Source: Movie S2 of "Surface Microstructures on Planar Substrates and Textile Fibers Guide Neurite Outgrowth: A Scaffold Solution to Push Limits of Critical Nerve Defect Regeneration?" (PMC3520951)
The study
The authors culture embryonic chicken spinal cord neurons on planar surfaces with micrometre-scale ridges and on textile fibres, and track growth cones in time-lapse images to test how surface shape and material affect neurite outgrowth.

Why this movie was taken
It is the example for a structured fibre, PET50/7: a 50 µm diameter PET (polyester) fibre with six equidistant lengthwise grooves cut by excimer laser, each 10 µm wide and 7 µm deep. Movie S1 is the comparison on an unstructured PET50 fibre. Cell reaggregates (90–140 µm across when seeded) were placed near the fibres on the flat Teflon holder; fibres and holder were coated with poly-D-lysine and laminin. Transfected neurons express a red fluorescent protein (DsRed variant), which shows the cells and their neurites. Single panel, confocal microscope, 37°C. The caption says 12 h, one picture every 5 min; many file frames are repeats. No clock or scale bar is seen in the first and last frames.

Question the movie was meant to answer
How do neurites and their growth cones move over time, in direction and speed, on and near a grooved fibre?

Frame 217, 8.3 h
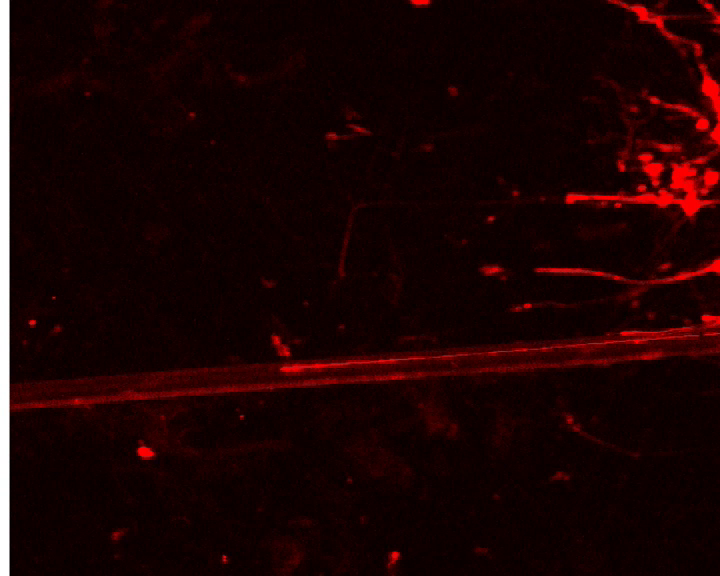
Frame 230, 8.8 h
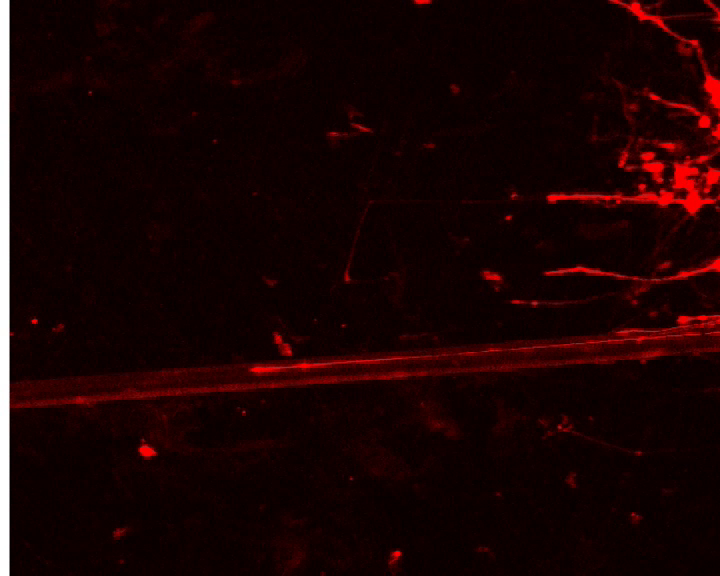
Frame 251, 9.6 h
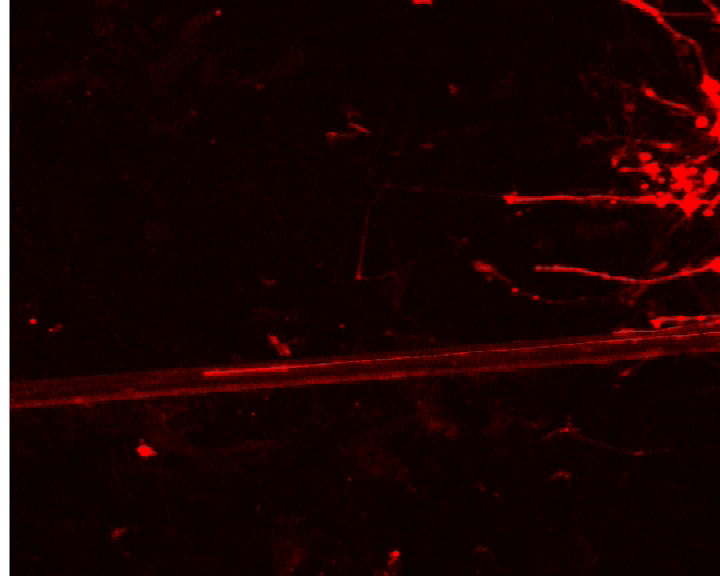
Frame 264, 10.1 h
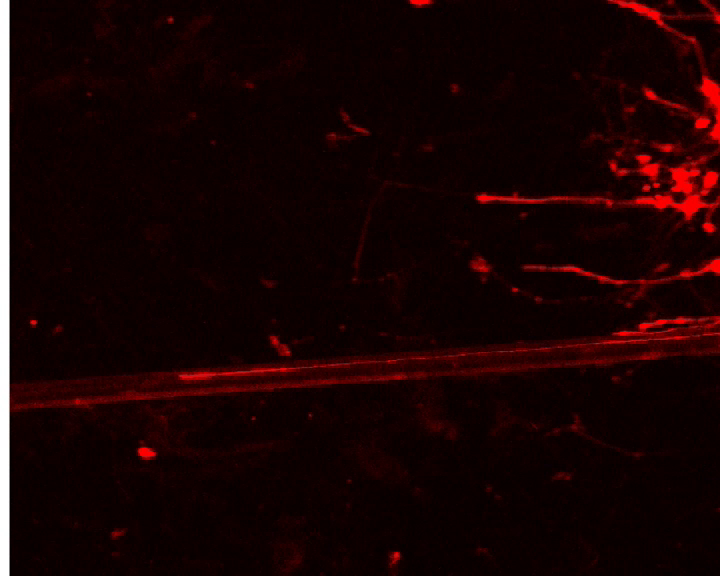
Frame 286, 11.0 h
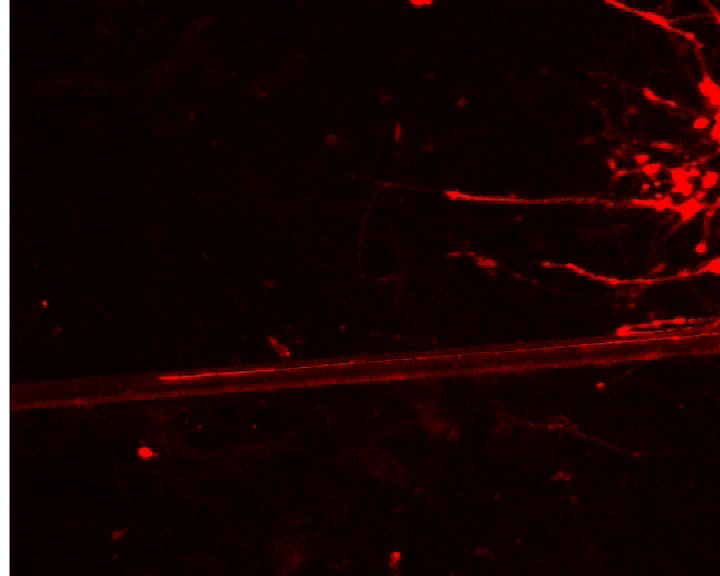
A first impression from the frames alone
Two neurites stop at nearly the same point on the fibre edge while a neighbour on the same fibre runs on. Seen: the second aligned tip creeps only a little over most of the movie. The thick tip that appears near 8 h advances steadily along the edge, reaches almost the same place by about 11 h, creeps slightly further and stops there. The leading growth cone meanwhile covers about 840 µm on the same fibre, a short distance to the side. Inference: a local stop such as a damaged groove lip, a gap in laminin, the fibre-holder corner or an unlabelled obstacle would explain two stalls at one spot better than two unrelated slow neurites. The follower could instead be halted by contact with the stalled growth cone. If lanes on one fibre differ this much, outgrowth depends on the individual groove or ridge as well as on the fibre type.

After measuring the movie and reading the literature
Two nerve tips end together beside a strand
On one grooved polyester fibre, two growing nerve tips ended within about 10 pixels of each other, near where a thin strand met the fibre edge early in the film, but whether that strand stopped them is untested and it had nearly faded when the second of the two arrived.

The cause of the stop is untested: there is no height information, no image of the groove or its laminin coat at the spot, and only one grooved-fibre film.

What is seen is this. Of three tips tracked on one fibre, two end at x 608-620 and one passes. The second cone reaches x about 620 by 4 h and barely moves for six hours. A thicker tip appears near 8 h on a separate track above the fibre edge, slows from x 655 onward, and meets the stalled cone at about 11 h. The merged front then moves on about 10 px and holds for half an hour, too short to call a stop when these cones normally pause and retract. The leader does not run on to the end either: it halts at 10.7 h and pulls back.

The first reader missed a visible landmark. A strand meets the fibre edge at x 606-609 from the first frame. A line detector gives it a contrast of 16-32 for the first five hours, against at most 3.6 on seven empty stretches of edge. The second cone stalls just short of it. Neurite contact, first with the strand and then between the two tips, is my leading account, at about 40%.

Several measurements go against it. The strand fades to about 5-7 before the thick tip arrives and can no longer be separated from it, so it speaks for one stall of two. The thick tip passed the region of another faint strand, near x 705, without stopping, and was already slowing before it touched the stalled cone. Two slow cones ending close together by chance is almost as likely, at 35%; long single stalls also occur on the smooth fibre of Movie S1, though no double stop does (0 of 1).

The wider claim, that individual grooves differ in how well they carry axons, is not supported: the two tips shared a track only in the last hour, and the leader was itself slow at x 600-580.

The paper pictures the event in Fig. 3D without comment and otherwise pools velocities. Fig. 3D also suggests that the movie's 12 h clock is stretched by 1.3-1.5 fold, so nominal speeds run low. Cones halting on contact with neurites is long known as a subject. This is one short, projected example, of low interest.

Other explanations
A. Two separately slow or pausing cones that end close together by chance (35%). For: the paper describes pauses, retractions and arresting as usual; the thick tip slowed 35-40 px early; the leader also stopped, at 10.7 h; S1 shows a long single stall on a smooth fibre. Against: end points within about 10 px, near a visible landmark.
B. Local defect of the groove lip or a laminin gap (15%). For: tight location; the laser grooves have rippled interiors. Against: the thick tip was on a separate track until the last hour. The leader was also slow at x 600-580 (30 um/h, against 87-95 um/h beyond x 450), near a static bright spot at x 585-590, so slow patches are not special to the edge lane. Untested: no SEM or laminin staining.
C. Holder corner or height change (10%). For: the neurites reach the fibre from outside it. Against: no boundary seen at that x. Untested in a single projection.
D. Drift, repeated frames or compression: rejected; positions persist over tens of distinct images and drift is a few px, vertical.
E. Follower halted only by the stalled cone: folded into the leading account. Not separable after the merge.

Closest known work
Nearest: PMC3520951 (opened, full text): same event pictured in Fig. 3D, growth-cone arrest stated in general. Left as new: only the description that two tips end near one strand, n = 1.
PMC3705140 (opened, passages): NG108-15 cones collapse into retraction or a controlled halt; its reference list names Kapfhammer and Raper 1987, 'Collapse of growth cone structure on contact with specific neurites in culture' (that paper not opened). Same: cones halting. Differs: cell line, no strand or fibre in the passages read.
PMC5478281 (opened, passages): axon shafts zipper, cross and entangle; says growth cone-axon interaction has been much studied. Same: neurites joining. Differs: shafts, not halted tips.
PMC2346466 (opened, passages): axons stall at variable positions in Drosophila neuroglian mutants. Differs: mutant, in vivo.
No paper was found on two tips stopping at one site of a grooved fibre, in 7 searches limited to titles and abstracts.

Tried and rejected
Drift or repeated frames as cause: rejected. Bead at x 652: the thick tip slowed near it (18 px/h) but passed. Strand near x 703 as a control for 'strand stops cone': passed, which counts against the leading account. Persistence of the main strand to the second arrival: not shown, contrast falls from 32 to about 5-7, also against. A third process that emerges below the fibre near x 640 at about 8.8 h lies elsewhere and moves out and back; not counted. First S1 tip tracker failed (all zeros) and was replaced by a kymograph; its tip list still jumps between branches, so only the kymograph shape is used. Groove-by-groove comparison: dropped, grooves are not resolved at the spot.

